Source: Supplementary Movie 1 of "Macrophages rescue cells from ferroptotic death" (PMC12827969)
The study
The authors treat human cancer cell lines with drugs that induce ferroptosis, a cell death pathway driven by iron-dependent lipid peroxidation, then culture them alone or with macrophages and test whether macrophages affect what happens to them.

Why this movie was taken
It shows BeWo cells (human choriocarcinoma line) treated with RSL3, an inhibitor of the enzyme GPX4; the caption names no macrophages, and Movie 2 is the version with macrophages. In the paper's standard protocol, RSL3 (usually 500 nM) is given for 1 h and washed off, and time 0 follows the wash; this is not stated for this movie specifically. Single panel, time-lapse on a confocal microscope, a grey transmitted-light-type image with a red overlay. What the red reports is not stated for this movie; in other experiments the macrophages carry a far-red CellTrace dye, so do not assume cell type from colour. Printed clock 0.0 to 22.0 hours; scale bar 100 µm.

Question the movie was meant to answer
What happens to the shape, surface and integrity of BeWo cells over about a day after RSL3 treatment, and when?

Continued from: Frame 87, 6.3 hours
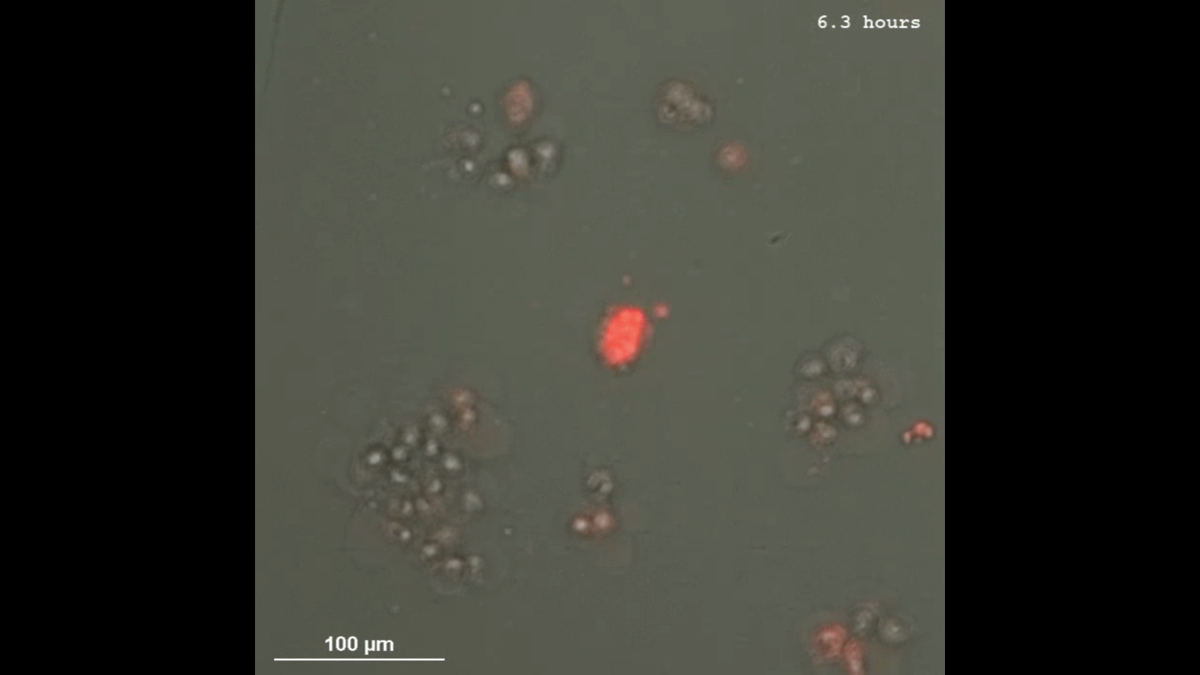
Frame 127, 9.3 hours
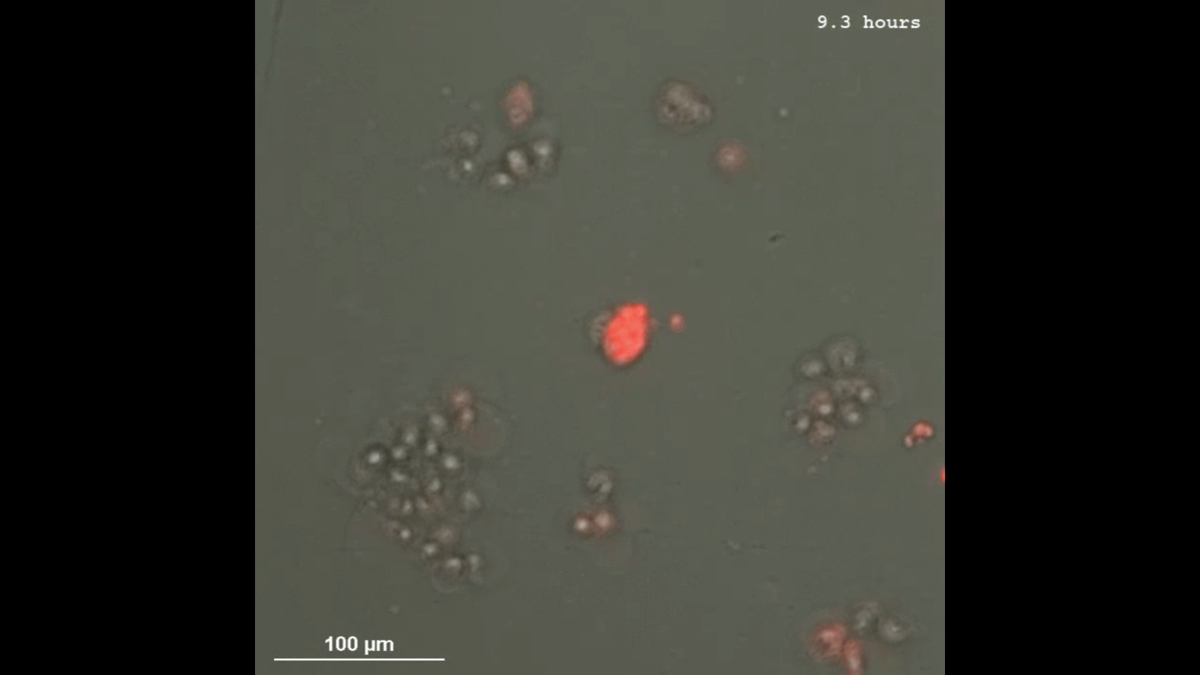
The intensely labelled cell is still changing shape, so I was too quick at 6.3 hours to suggest it had probably stopped maintaining itself. A granular, signal-poor region reappears along one side and is distinct by 8.3 hours, while the labelled body becomes tapered. The freed bead first lies close to the cell, then sits clearly farther away from 8.3 hours. A living cell turning or extending its cytoplasm would explain this, although a late bleb, or slow rotation of a dead cell bringing a hidden side into view, remains possible. The strong signal persists without a large clear balloon, so gross ferroptotic swelling is still not evident here.

The labelled body travelling along the field edge reappears at 6.7 hours, shows again farther on at 7.0 and 7.3, and comes to rest at 8.3. These sightings line up as one body moving about 75 µm per hour on average since 5.0 hours. Such steady travel could be a crawling cell, but it is fast for an epithelial cell, so passive drift followed by settling is at least as plausible.

The BeWo islands and clusters keep their compact remnants and faint balloons in place, with no visible recovery, clearance or new wave of rupture. Their main collapse therefore finished within roughly the first five hours.

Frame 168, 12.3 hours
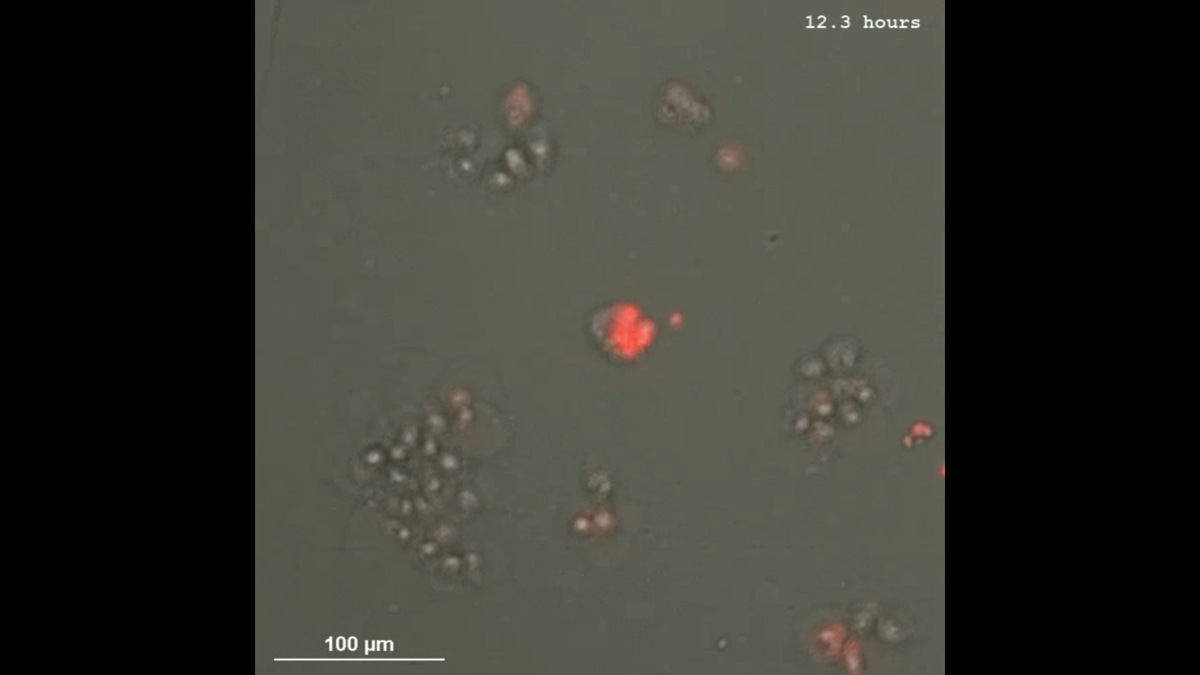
The intensely labelled cell contracts and then reshapes its surface, which supports my view at 9.3 hours that it had not simply become inert. It keeps its tapered form until 9.7 hours, then shortens into a round body within 20 minutes, its labelled area falling by nearly a fifth as small knobs appear at its surface. A lobe stands out at one end by 10.3 hours, the body widens again by 11.0, and at 12.3 hours one lobe is set off by a notch and the signal-poor side looks broader. Actomyosin contraction and blebbing in a living cell would explain so quick a change, but so would slow apoptosis-like death; passive loosening or detachment of a dead cell is less likely, though possible. The label becomes patchier without a large clear balloon, so gross ferroptotic rupture is still not evident. The freed bead stays separate.

The labelled body at the field edge moves farther into view from 10.0 hours, then withdraws by 11.3 hours, while the other cells hold their positions. That reversal hints at a motile or shape-changing cell, although it remains mostly hidden.

The BeWo remnants are essentially unchanged, so their collapse leaves lasting debris with no visible recovery or clearance.

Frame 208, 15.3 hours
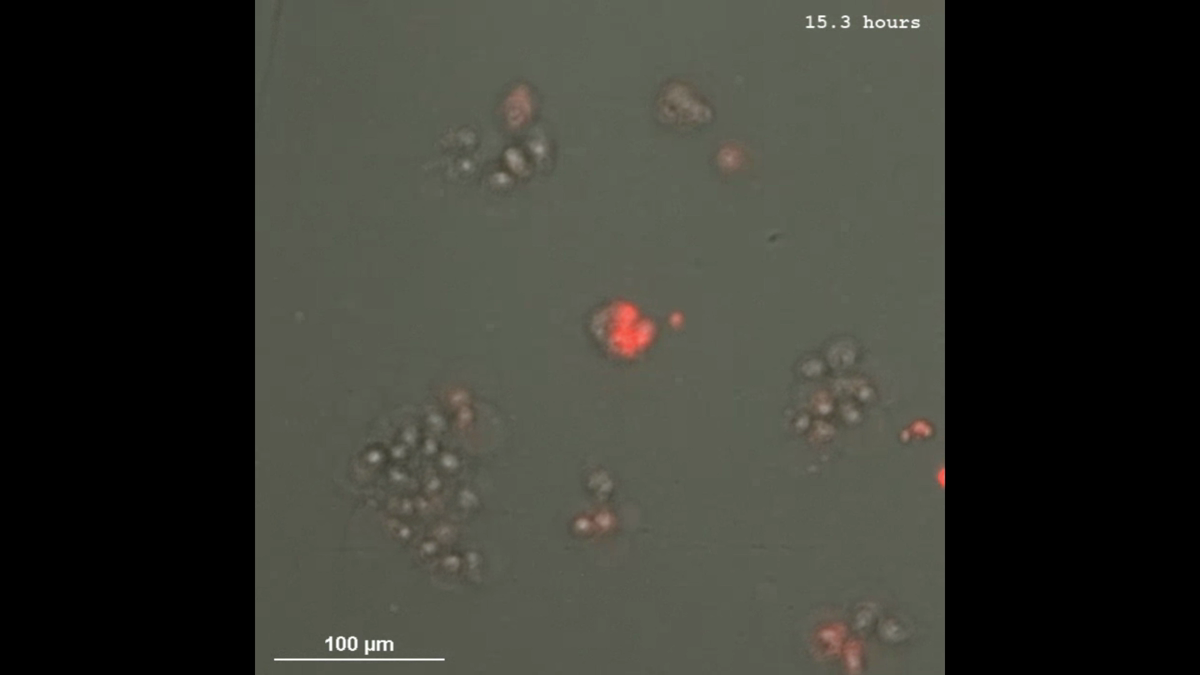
The BeWo cells show no further biological change over these three hours. Their compact remnants and faint balloon outlines keep the same positions, with no new swelling, rupture or respreading. With membranes failed and cytoplasm probably lost, nothing remains to drive movement, and no visible process clears the debris.

The intensely labelled cell also slows. It keeps its place, its signal-poor granular side and the notch seen at 12.3 hours, while the labelled lobes either side of the notch become only slightly rounder and more distinct. Weak residual contraction could do this, but so could gradual settling of a dead cell, so the case for a living cell is weaker than I put it at 12.3 hours. Its freed bead does not move.

The labelled body at the field edge shows more at 13.3 hours, less at 13.7 and more at 14.3, but the whole field shifts by up to about half a micrometre in step with this, so it is no sign of motility. Only its slightly larger showing at 14.7 is not explained by that drift. The small labelled cluster nearby barely rearranges.

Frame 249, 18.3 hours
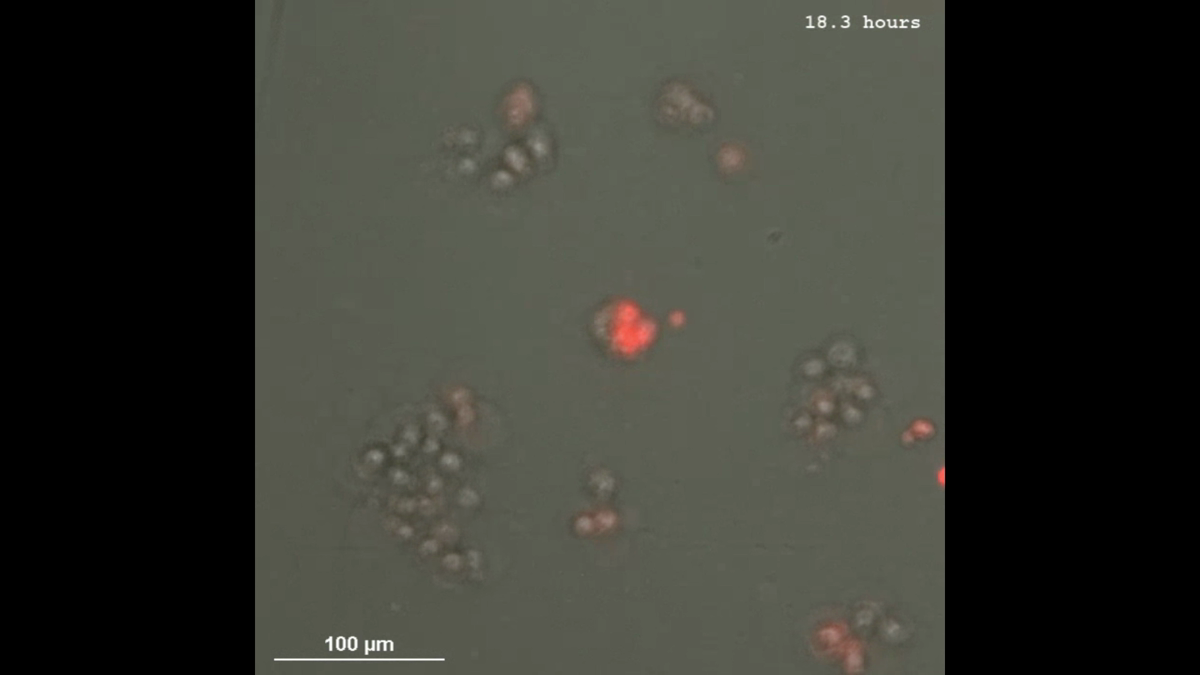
The culture stays inert, and no cell visibly dies or recovers in these three hours. The collapsed BeWo groups keep their compact remnants in place. The large solitary cell also keeps its form: it collapsed between 0.7 and 1.0 hours, and the granular, lobed, tapered body seen now is that remnant. It looks smoother at 18.3 hours, with its rounded parts standing out, but it has not changed more than at any quiet interval. Slow settling of dead material could soften its texture, and nothing suggests late membrane failure.

The intensely labelled cell keeps its signal-poor side, lobes and detached bead almost unchanged, which further weakens the case for active motility. The labelled body at the field edge stays where it is, with only small changes in how much of it shows, while the small cluster beside it shifts only slightly, as loose debris could. A culture this still fits cells that can no longer power their cytoskeleton, although stillness alone does not prove that every cell is dead.

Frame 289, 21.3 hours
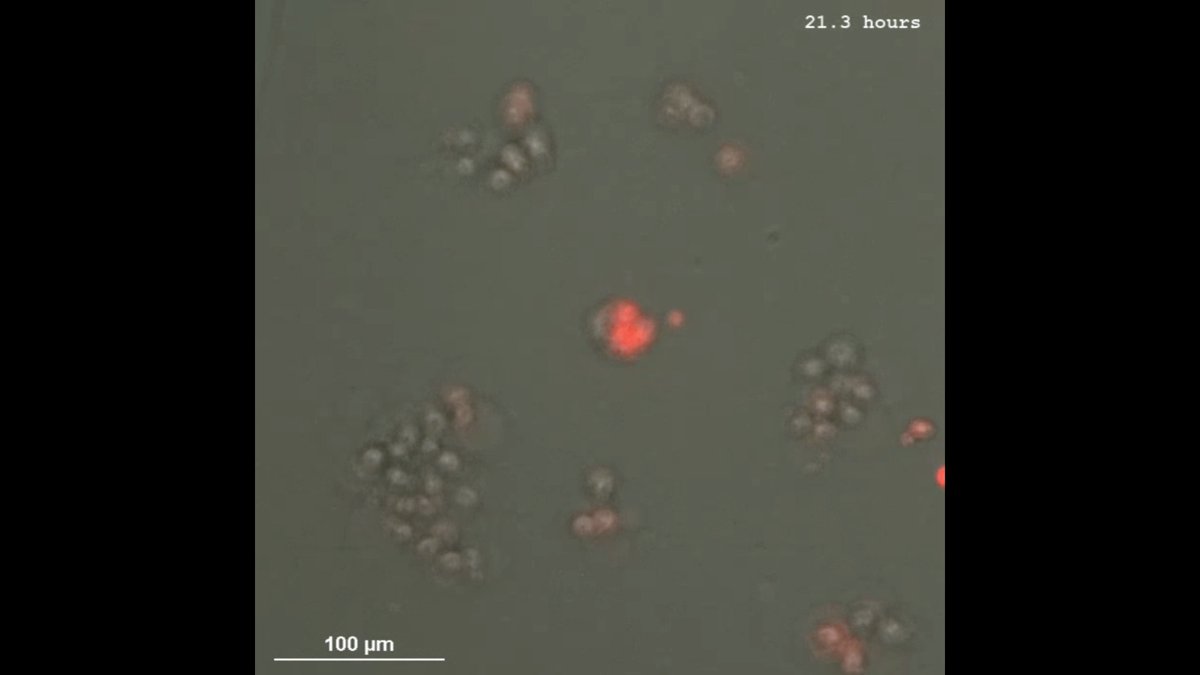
The culture has reached a stable end state, with no further swelling, rupture, respreading or clearance in these three hours. The BeWo islands keep their compact remnants and faint balloon outlines in place. Such stillness suggests cells that can no longer power their cytoskeleton or pump ions, although it cannot prove that every one is dead.

The large solitary cell keeps the lobed, shrunken form it has had since its early collapse. With no respreading in the hours since, that collapse looks permanent and is probably death.

The intensely labelled cell also holds its lobes, signal-poor side and detached bead. It still carries a little over half of its starting signal, but so do cells that collapsed in the first two hours, so retained signal cannot separate bound label in a dead body from an intact but inactive cell. The labelled body at the field edge stays put too, giving no new evidence of motility.

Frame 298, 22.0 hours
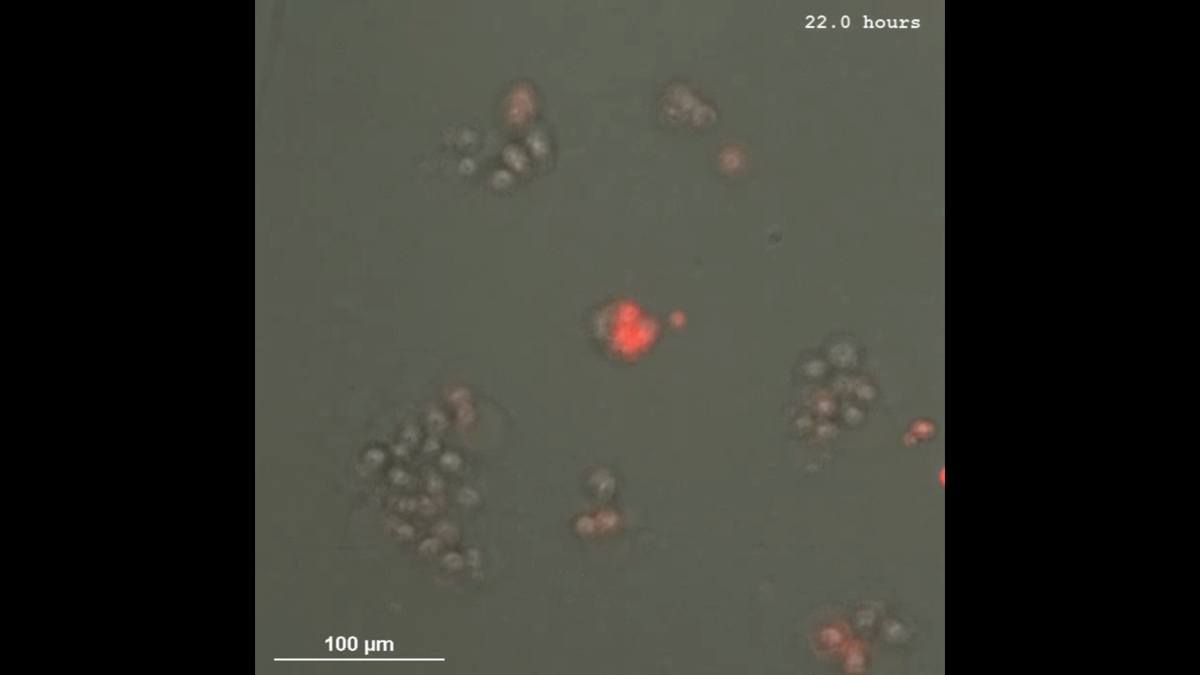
The BeWo culture ends in the same inert state, with no new swelling, rupture, respreading or clearance in these 40 minutes. The island remnants, the solitary cell's remnant and the intensely labelled cell with its bead all keep their form and spacing. Everything shifts together by less than a micrometre, so this is stage drift rather than cell movement, and it probably also explains why less of the labelled body at the field edge is visible.

Across the movie, most BeWo cells balloon, lose their borders and collapse to compact remnants within about five hours, in staggered, abrupt steps. Uncontrolled lipid peroxidation after GPX4 inhibition, leaving membranes too leaky to hold back ions and water, would explain this, but no lipid-peroxidation readout, ferroptosis inhibitor or untreated control is shown here to prove it. The remnants then persist for some 17 hours, and no cell visibly removes them.

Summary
BeWo cells depend on GPX4 to detoxify lipid hydroperoxides. In other ferroptosis models, GPX4 inhibition lets peroxidised membranes leak, so cells round up, swell into a bleb and rupture (PMC8167089). The movie fits that sequence without proving it. At 0.0 hours most cells keep defined borders, although clear balloons already bulge from two groups. The small cluster briefly flattens at 0.3 hours, then blebs again by 0.7. The large island's upper cells and the large solitary cell collapse between 0.7 and 1.0 hours; the island's last lower cells follow by 2.3. The single round labelled cell swells from about 25 to 32 µm, roughly doubling its volume if spherical, then ruptures by 1.7, and the small cluster fails by 1.7 to 2.0. The loose group's broad cells collapse from 2.7 hours, and its last balloons vanish by about 4.7. Compact, probably nuclear, remnants then persist to 22.0 hours without visible recovery or clearance.

The intensely labelled cell rounds, condenses, sheds a bead and reshapes until about 12 hours. Its retained signal says little about integrity, because collapsed cells keep a similar fraction of theirs.

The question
The movie answers the question of shape and timing clearly, but integrity only partly. BeWo cells round up, extend smooth, clear balloons, lose their borders and collapse to compact bodies, mostly between 0.7 and 4.7 hours. The frames at 0.0 and 2.0 hours show the large island, small cluster and both single cells before and after collapse; 2.0 and 4.7 show it in the loose group. Those at 15.3 and 22.0 show no recovery. Vanishing rims and balloon edges suggest rupture, but no known permeability dye confirms it. Swelling had begun before the movie, so its onset is missed. The cause remains inferred here, yet the paper's companion movies on another microscope support it: untreated BeWo islands stay spread and grow over about a day, RSL3 alone leaves similar compact, ballooned remnants, though more slowly, and with ferrostatin-1 many RSL3-treated islands stay spread, although some cells still round up or fragment.

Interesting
First, most of the large island's upper cells fail within about 20 minutes, its lower cells over the next 80, and other groups hours later. In other cells ferroptosis spreads as a wave of about 5.5 µm per minute and can cross gaps of some 100 µm (PMC11639682), so contact is not required. Spread could explain the island, but so could shared drug exposure; the separate solitary cell failing in the same 20 minutes favours neither. The timing is fairly certain, the cause is not. Tracking a lipid-peroxidation sensor and a permeability dye in dense and sparse cultures, with ferrostatin-1 added midway, would help separate these.

Second, the small cluster's balloon flattens at 0.3 hours before the cells fail. Membrane repair may buy time, as ESCRT-III does in other ferroptosis models (PMC8167089). Confidence is low, because focus shifted and the lobe soon rounds up again. Imaging tagged CHMP4B with calcium, and depleting CHMP4B or CHMP5, would test it.

Third, the intensely labelled cell condenses and sheds a bead without a large, clear balloon. In the companion movie with macrophages, this label lies in large BeWo-like clusters, including a few intense cells, while the many small added cells carry another signal. It is therefore probably a strongly labelled BeWo cell that is resistant or dying differently, though another cell type is not excluded. The difference is clear, its meaning is not. Lineage markers, a permeability dye and a caspase reporter would help.

